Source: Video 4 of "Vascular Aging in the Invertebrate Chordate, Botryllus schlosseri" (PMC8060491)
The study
The authors compare the transparent blood vessels lying outside the bodies (zooids) of young and old colonies of the sea squirt Botryllus schlosseri, using gene expression, staining, live imaging, drug treatment and regeneration tests.

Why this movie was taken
It shows part of the vessel network of one living old colony (wild-type; old means more than 1 year in this test) in seawater with 400 µM BAPN, an inhibitor of lysyl oxidase, an enzyme needed for collagen cross-linking. A companion movie shows a young colony. Fluorescent BSA was injected into the vessels and labels vascular cells (white here; the caption says BSA-488, the methods Alexa Fluor 594). At the colony edge, vessels end in finger-shaped ampullae. Single panel, fluorescence stereomicroscope. The caption gives one image every 10 min for 16 h, but the file has only 32 frames, so the real frame interval is unsure. No clock or scale bar is visible in the frames supplied.

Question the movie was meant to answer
Does the vessel network of an old colony change in extent or shape during BAPN treatment, and if so, how and where?

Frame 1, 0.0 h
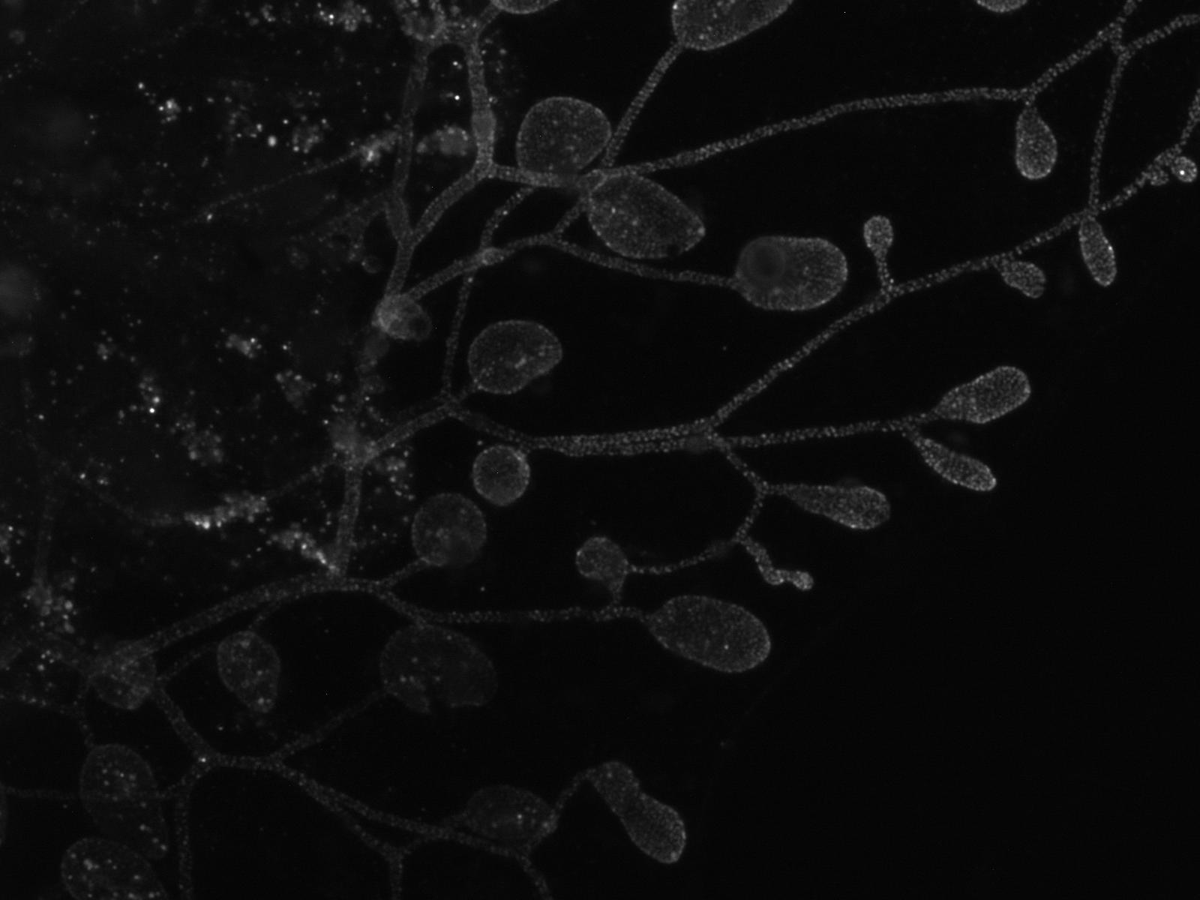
The blood network of an old *Botryllus* colony lies in the transparent tunic outside the zooids, linking them into one circulation. Zooid hearts and contracting ampullae, the blind finger-like ends, drive blood back and forth. In this species each vessel is known to be a single epithelial layer of epidermal origin, with its basal side and collagen-rich matrix facing the blood. Lysyl oxidase cross-links that collagen, and the wall cells sense its stiffness through integrins. Earlier work in *Botryllus* found that blocking the enzyme made the vessels regress within about a day. BAPN therefore tests whether an aged network still depends on ongoing cross-linking.

At this starting point the network is extended and mostly continuous. Slender branching vessels reach the colony margin, and many end in ampullae, from broad and rounded to narrow and club-shaped. The vascular cells carry BSA as fine dots along the walls, probably in endocytic vesicles. A few terminals are already small or beaded, so some remodelling may precede any drug effect. Toward the probable zooid side, brighter clumps may be blood cells or phagocytes that took up BSA, or autofluorescent cells; vessels there are faint, perhaps because they lie deeper. One frame cannot show blood flow or retraction.

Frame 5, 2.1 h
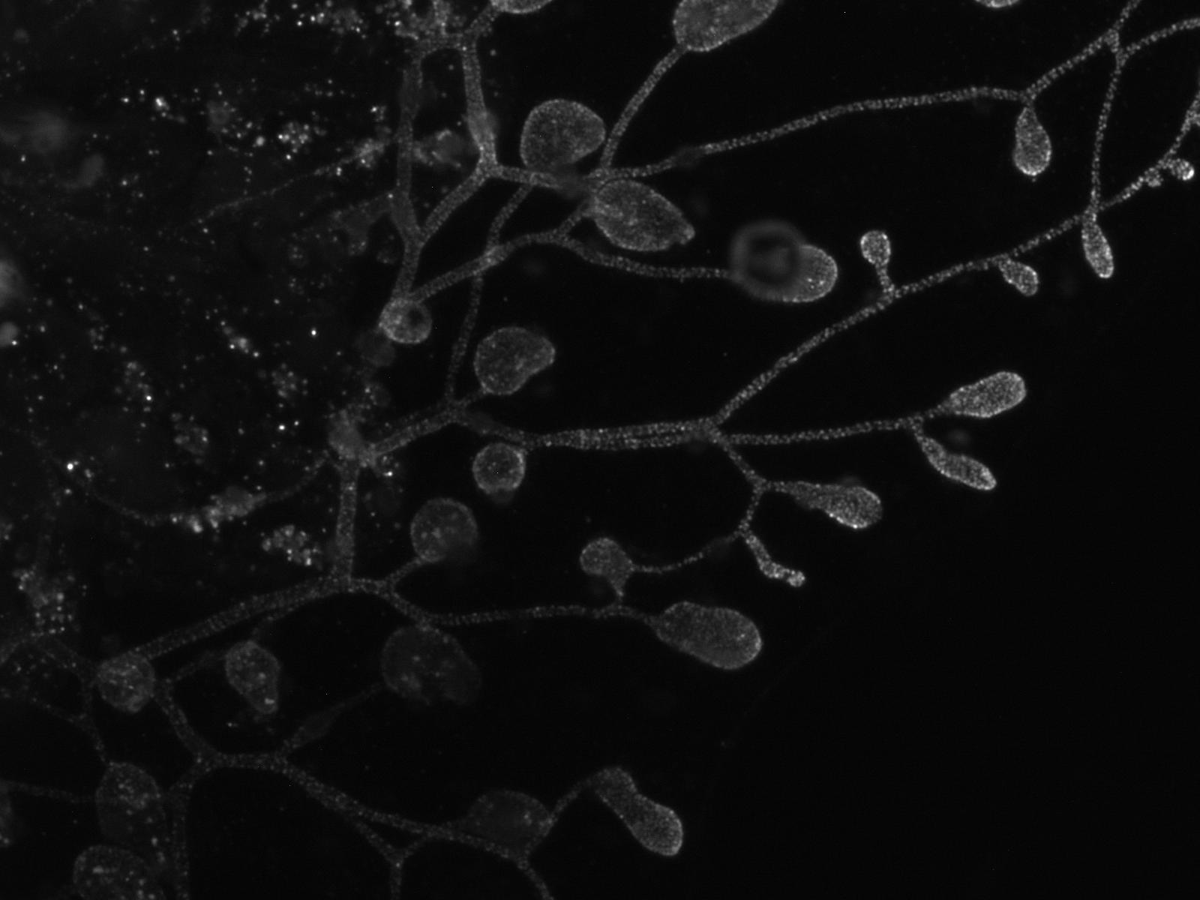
The old colony keeps its vessel network through this interval, but many ampullae become smaller together. Connecting vessels and branch points stay in place and no branch is lost, while most marginal ampullae narrow or shorten, with a typical loss of about a fifth of their projected area, and the small beaded terminal becomes more compact. Ampullae are known to contract rhythmically within minutes, so any single frame could catch them partly emptied. Here the decrease is shared and builds over several frames, so a sustained loss of volume is possible, but it is not yet separable from contraction.

BSA dots look denser and brighter in the shrinking ampullae, but the connecting vessels, which keep their width, brighten as well, and so do the free dots among the zooids. Packing of the same vesicles into less wall therefore cannot be the whole cause; continued uptake, focus or illumination must add to it. If BAPN is responsible for the shrinkage, newly made collagen would be poorly cross-linked and the wall cells would lose integrin-supported tension, favouring contraction before regression. Reduced filling with blood is equally possible. The ring over one ampulla's base is out of focus and should not be read as a constriction.

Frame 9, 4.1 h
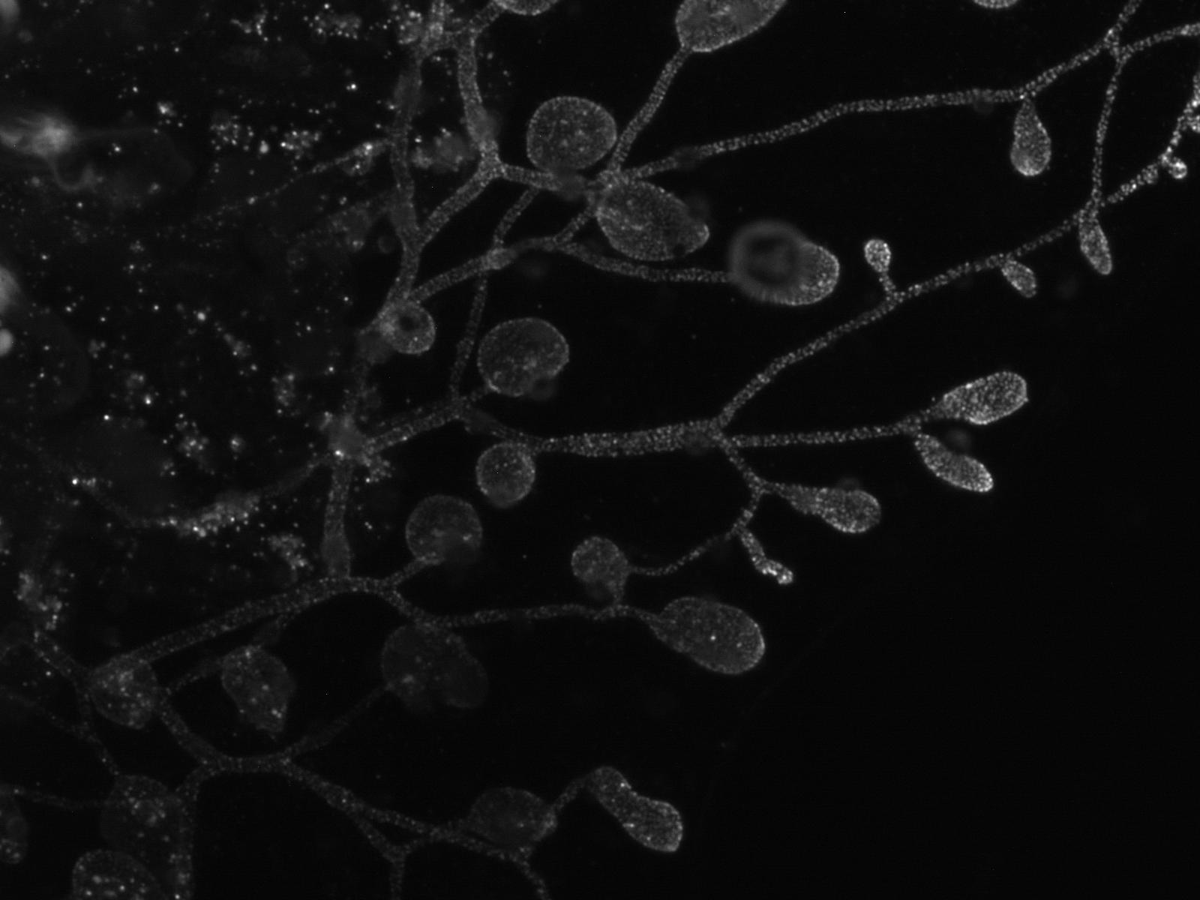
The old network stays connected, and its ampullae are still pumping or exchanging blood: nothing large has regressed. Most ampullae fill at about 3.1 h, partly empty by 3.6 h and fill again at 4.1 h, and the outer clubs take part as well as the rounded ampullae nearer the zooids. One of these changes from kidney-shaped to nearly spherical. Their walls can therefore still stretch and recoil. Filling and emptying in step fits contraction or a shift of blood across the whole network; in *Botryllus* before takeover, ampullae across a colony are known to pulse in synchrony about every 90 s (PMC9720745), so images half an hour apart would catch different phases. Part of the earlier decrease was probably such a phase.

The smallest terminals near the margin recover least. The beaded tip shortens slightly and the knob-like side ampulla stays smaller than at 2.1 h, while two other small side ampullae only regain their 2.1 h size; all stalks persist. These may be early sites of regression, where weakly supported wall cells contract and little blood returns, but ordinary turnover in an aged network is equally possible. Any BAPN effect is therefore local and modest so far.

Bright dots in the zooid region change position between frames, consistent with motile or circulating cells.

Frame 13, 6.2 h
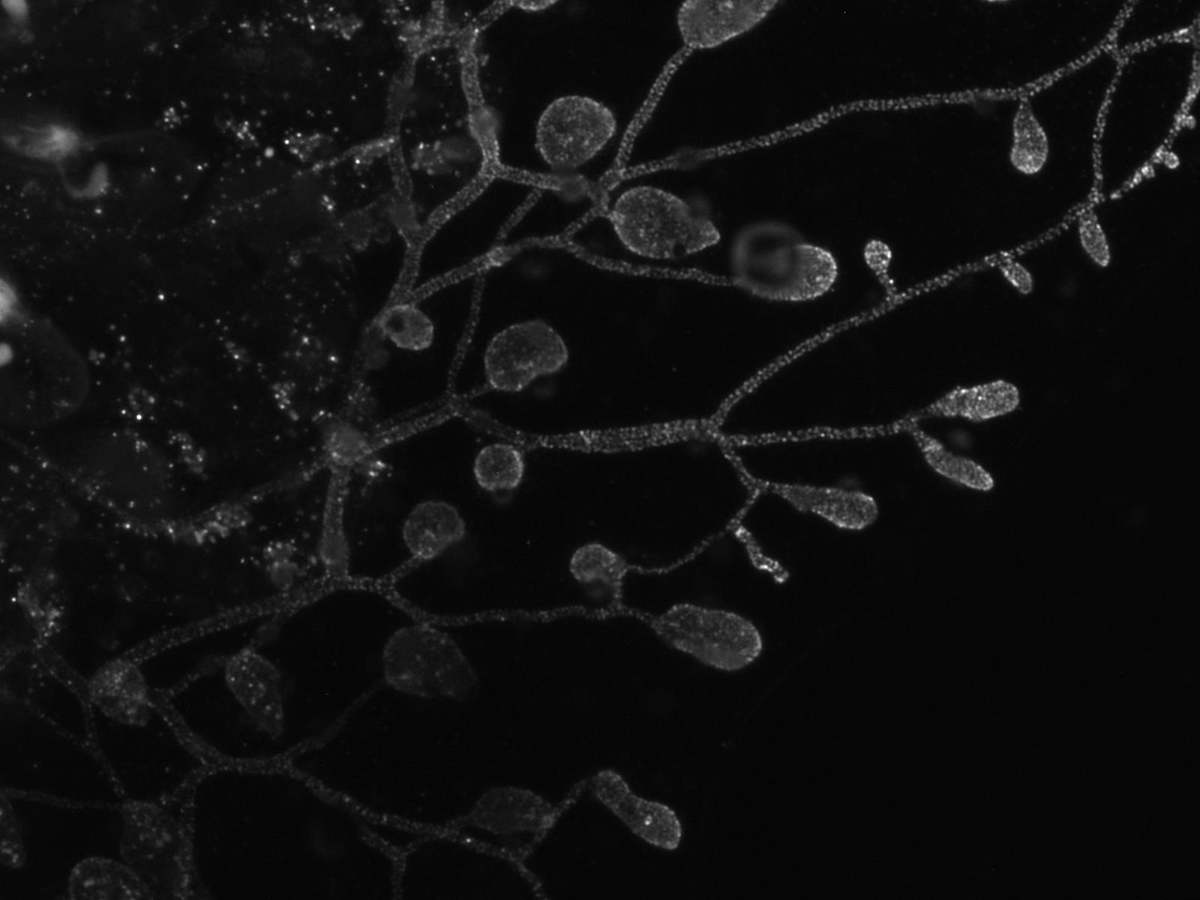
The old network keeps its connections, but its ampullae lose volume again. Rounded ampullae near the zooids, which had refilled at 4.1 h, shrink by 4.6 h and stay smaller, one of them indented again. Outer club-shaped ampullae narrow at the same time, then partly re-expand by 5.7 h, so blood still reaches them and their walls still stretch. The earlier refilling was therefore temporary, and a slow net loss on top of contraction is plausible again. Weak cross-linking could reduce wall tension and favour this, but lower blood pressure would look similar.

The smallest marginal structures recover least. The beaded terminal becomes thinner and kinked, while near the far margin a side knob shrinks and the vessel beside it becomes thinner and more beaded. There the network is also drawing together: the cross-vessel joining the two outermost vessels is about a tenth shorter than at the start, and it stays straight and open. Local retraction probably underlies this, although the trunks persist.

Within a zooid, a hook-shaped body that was already visible by about 3 h becomes sharper from 4.6 h. It is probably gut, perhaps the pyloric caecum beside the stomach, brightening through label or autofluorescence, or coming into focus.

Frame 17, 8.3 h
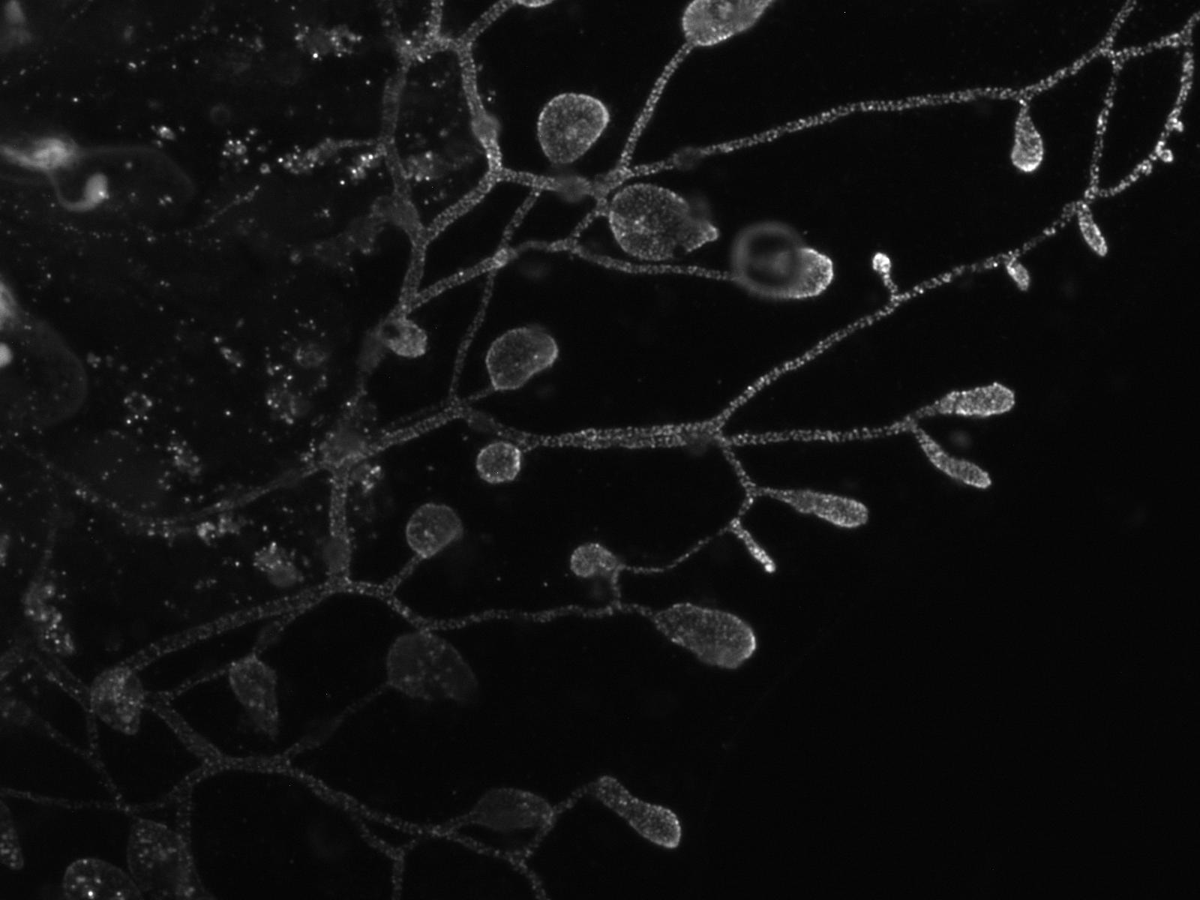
The old network still has all its visible connections, while its ampullae fill and then contract together, the smallest ends most deeply. At 7.7 h outer clubs and small side ampullae are fuller; at 8.3 h nearly all narrow at once, with one large ampulla near a branch point as the exception. The small ends follow the same phase as the large ones, but close further: the tiny side ampulla along the long outer vessel becomes a bright knob about a third of its starting area, and two neighbours become thin spindles. Their walls may simply have less lumen to spare, so collapse at this moment is not proof of regression.

The beaded terminal behaves differently in form, losing its kink and drawing back into a short, straight rod by 8.3 h. The far-margin cross-vessel goes on shortening, to about 15% below its first length. These two are better candidates for real retraction. Poor collagen cross-linking could drive them, but low blood supply or age-related turnover could do the same.

In the zooid region, several clusters of labelled dots stay in place while single dots move, suggesting settled phagocytes alongside motile or circulating cells.

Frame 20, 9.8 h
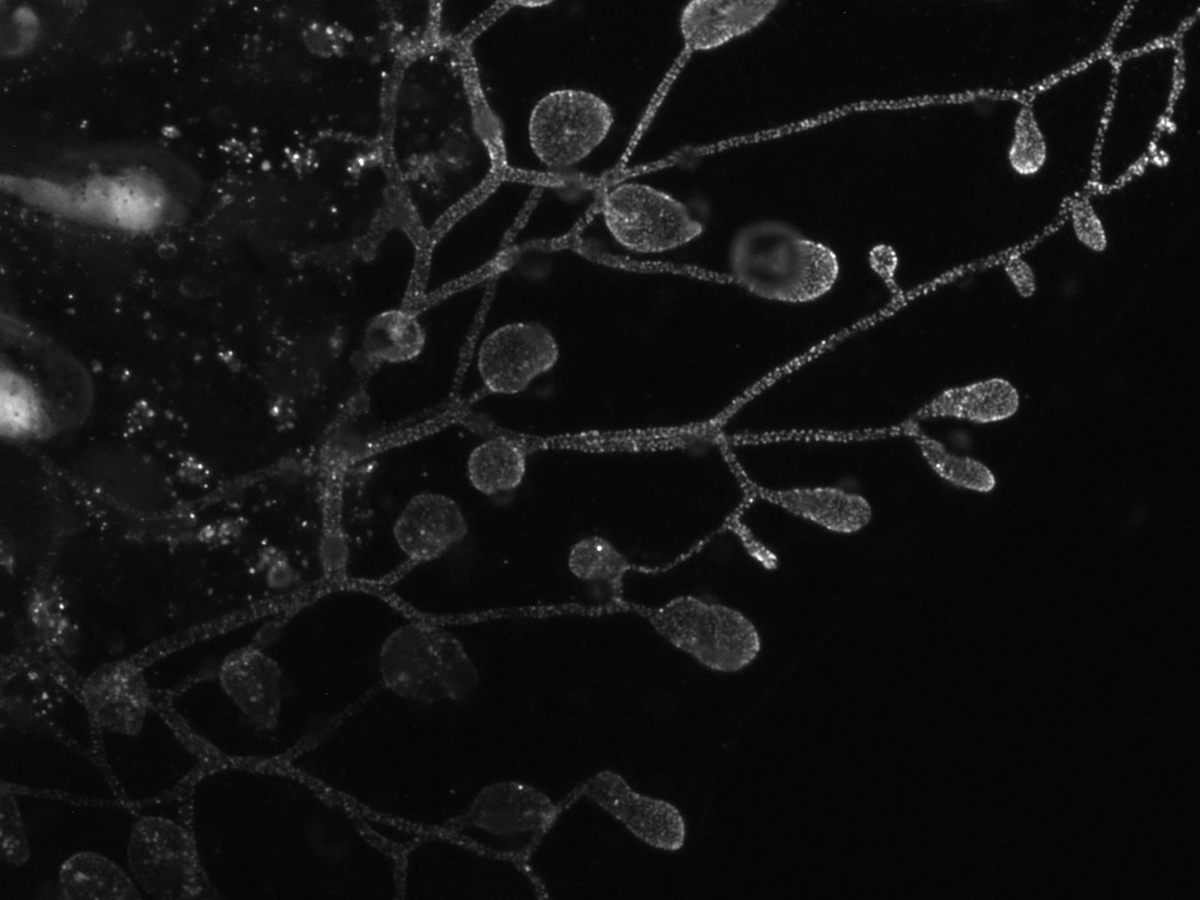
The old network refills: blood reopens even some of the ends that had closed down at 8.3 h, and no connection is lost. From 8.8 h onward most rounded ampullae near the zooids enlarge, most clearly by 9.8 h, and the outer clubs broaden. One large ampulla near a branch point does the opposite, shrinking abruptly by 9.3 h, so neighbours are not all in phase.

The tiny side knob swells into a small round ampulla, nearly doubling its area, and the two spindles beside it widen. These ends had at least partly collapsed and could still reopen. The beaded rod remains short. The far-margin cross-vessel also does not recover with the refill; it shortens further, to about a fifth below its first length, so pulsing of the ampullae does not explain it. Any BAPN effect still looks local.

Between 9.3 and 9.8 h, broad bright masses appear in two zooids together, one where the hook-shaped body had been. Contracting bodies or changed gut position are possible; sister *Botryllus* zooids are known to move in synchrony at times (PMC9720745). Shared timing suggests coordination, but the ampullae began refilling earlier, so this cannot have started it.

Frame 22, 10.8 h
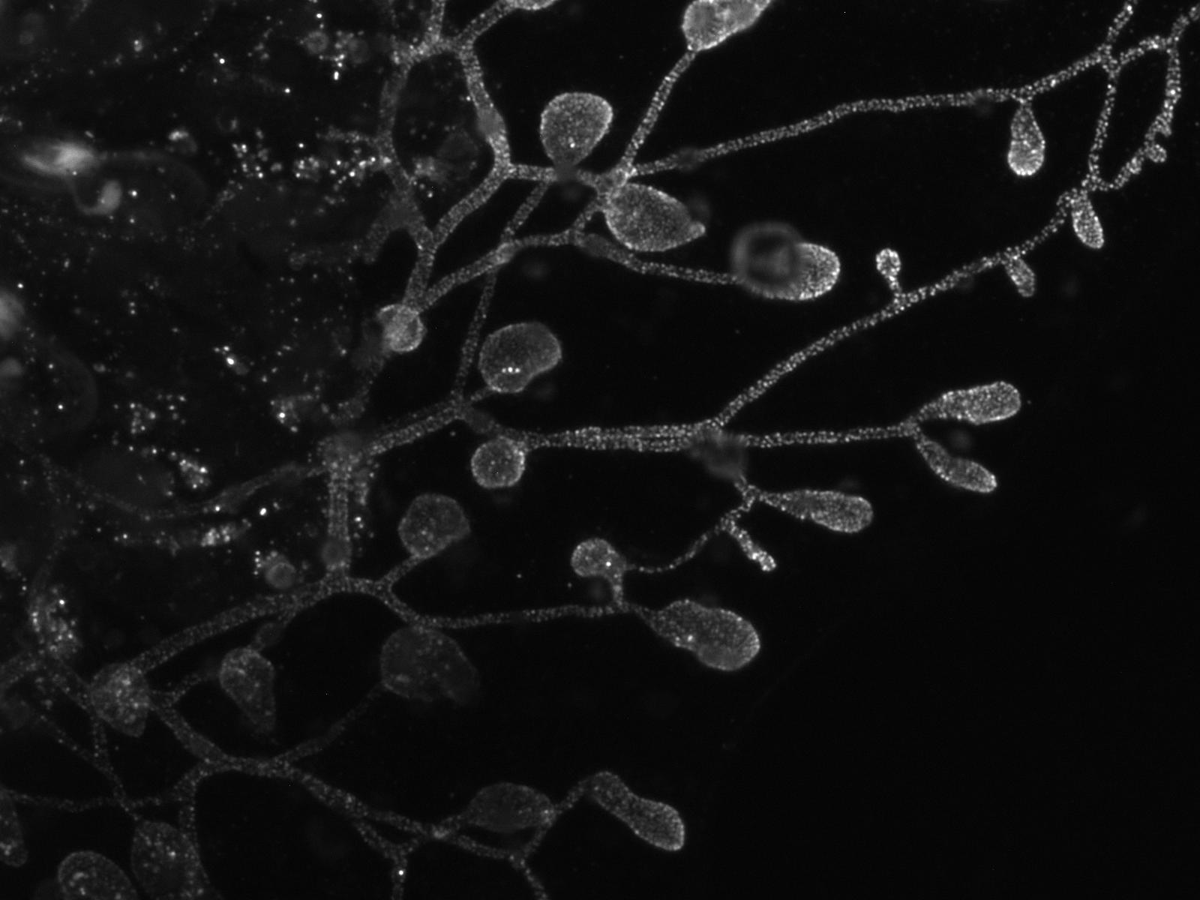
The old network mostly holds the volume it regained, and BAPN still produces no visible loss of a trunk or large ampulla. Most large ampullae stay rounded, and the outer clubs change little. Narrowing is again local: the reopened side knob gives back part of its gain but stays more open than at 8.3 h, and a small ampulla on the zooid-side vessel contracts by 10.8 h. The beaded rod stays short. In contrast, the beaded vessel at the far margin loses its dense bright knots after 10.3 h and looks more open, so small vessels are not all regressing together. The cross-vessel beside it keeps shortening, to about a quarter below its first length, so opening and retraction proceed side by side there. A blurred object hides one branch near its junction, so the branch should not be counted as lost.

The broad masses in both zooids are gone by 10.3 h, and the hook-shaped body is visible again. A brief, shared body contraction or gut movement fits this better than lasting damage. The ampullae stay filled afterward, so zooid activity and ampulla volume are not tightly linked here.

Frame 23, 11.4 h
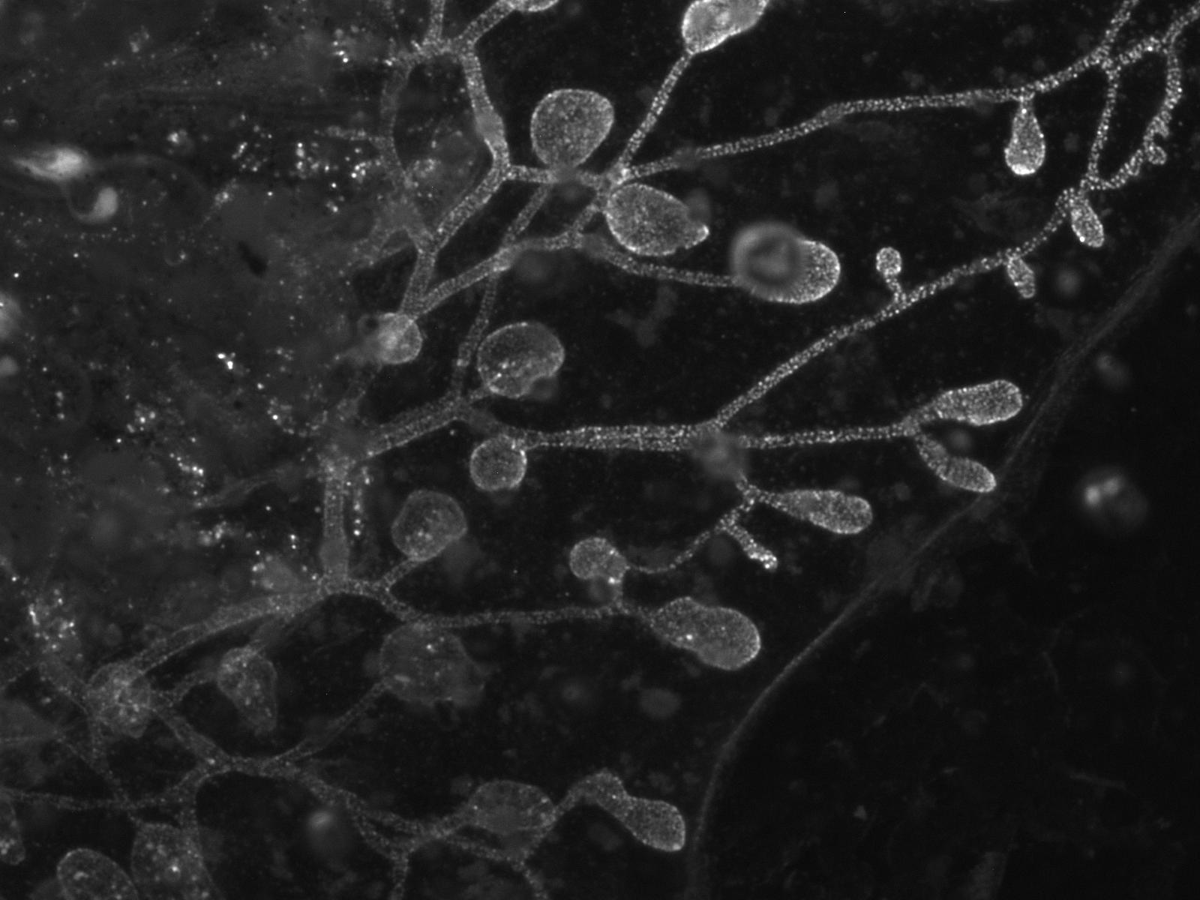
The old network keeps its form while most of its ampullae swell together: every trunk and junction I could follow is still there. The rounded ampullae near the zooids fill most clearly, and the outer clubs and even the small side knob widen a little, so blood still enters them and their walls still stretch. The beaded rod stays short. Filling in step across the field again fits a network-wide shift of blood or phase of contraction.

The tunic, zooid tissue and material outside the colony brighten together. This probably reflects changed illumination or exposure, so it is not evidence of BSA leaking from vessels weakened by BAPN. The added haze may enlarge ampullae slightly on the image, but their sharp outlines also lie further apart.

The brighter background does reveal the tunic margin, which was only faintly visible earlier. One outer club reaches almost to it, while other ampullae end well inside. That gap could reflect earlier retraction, but without seeing the margin clearly at the start it could equally be the colony's normal layout. More than 11 h of BAPN has therefore still not produced visible large-scale regression here.

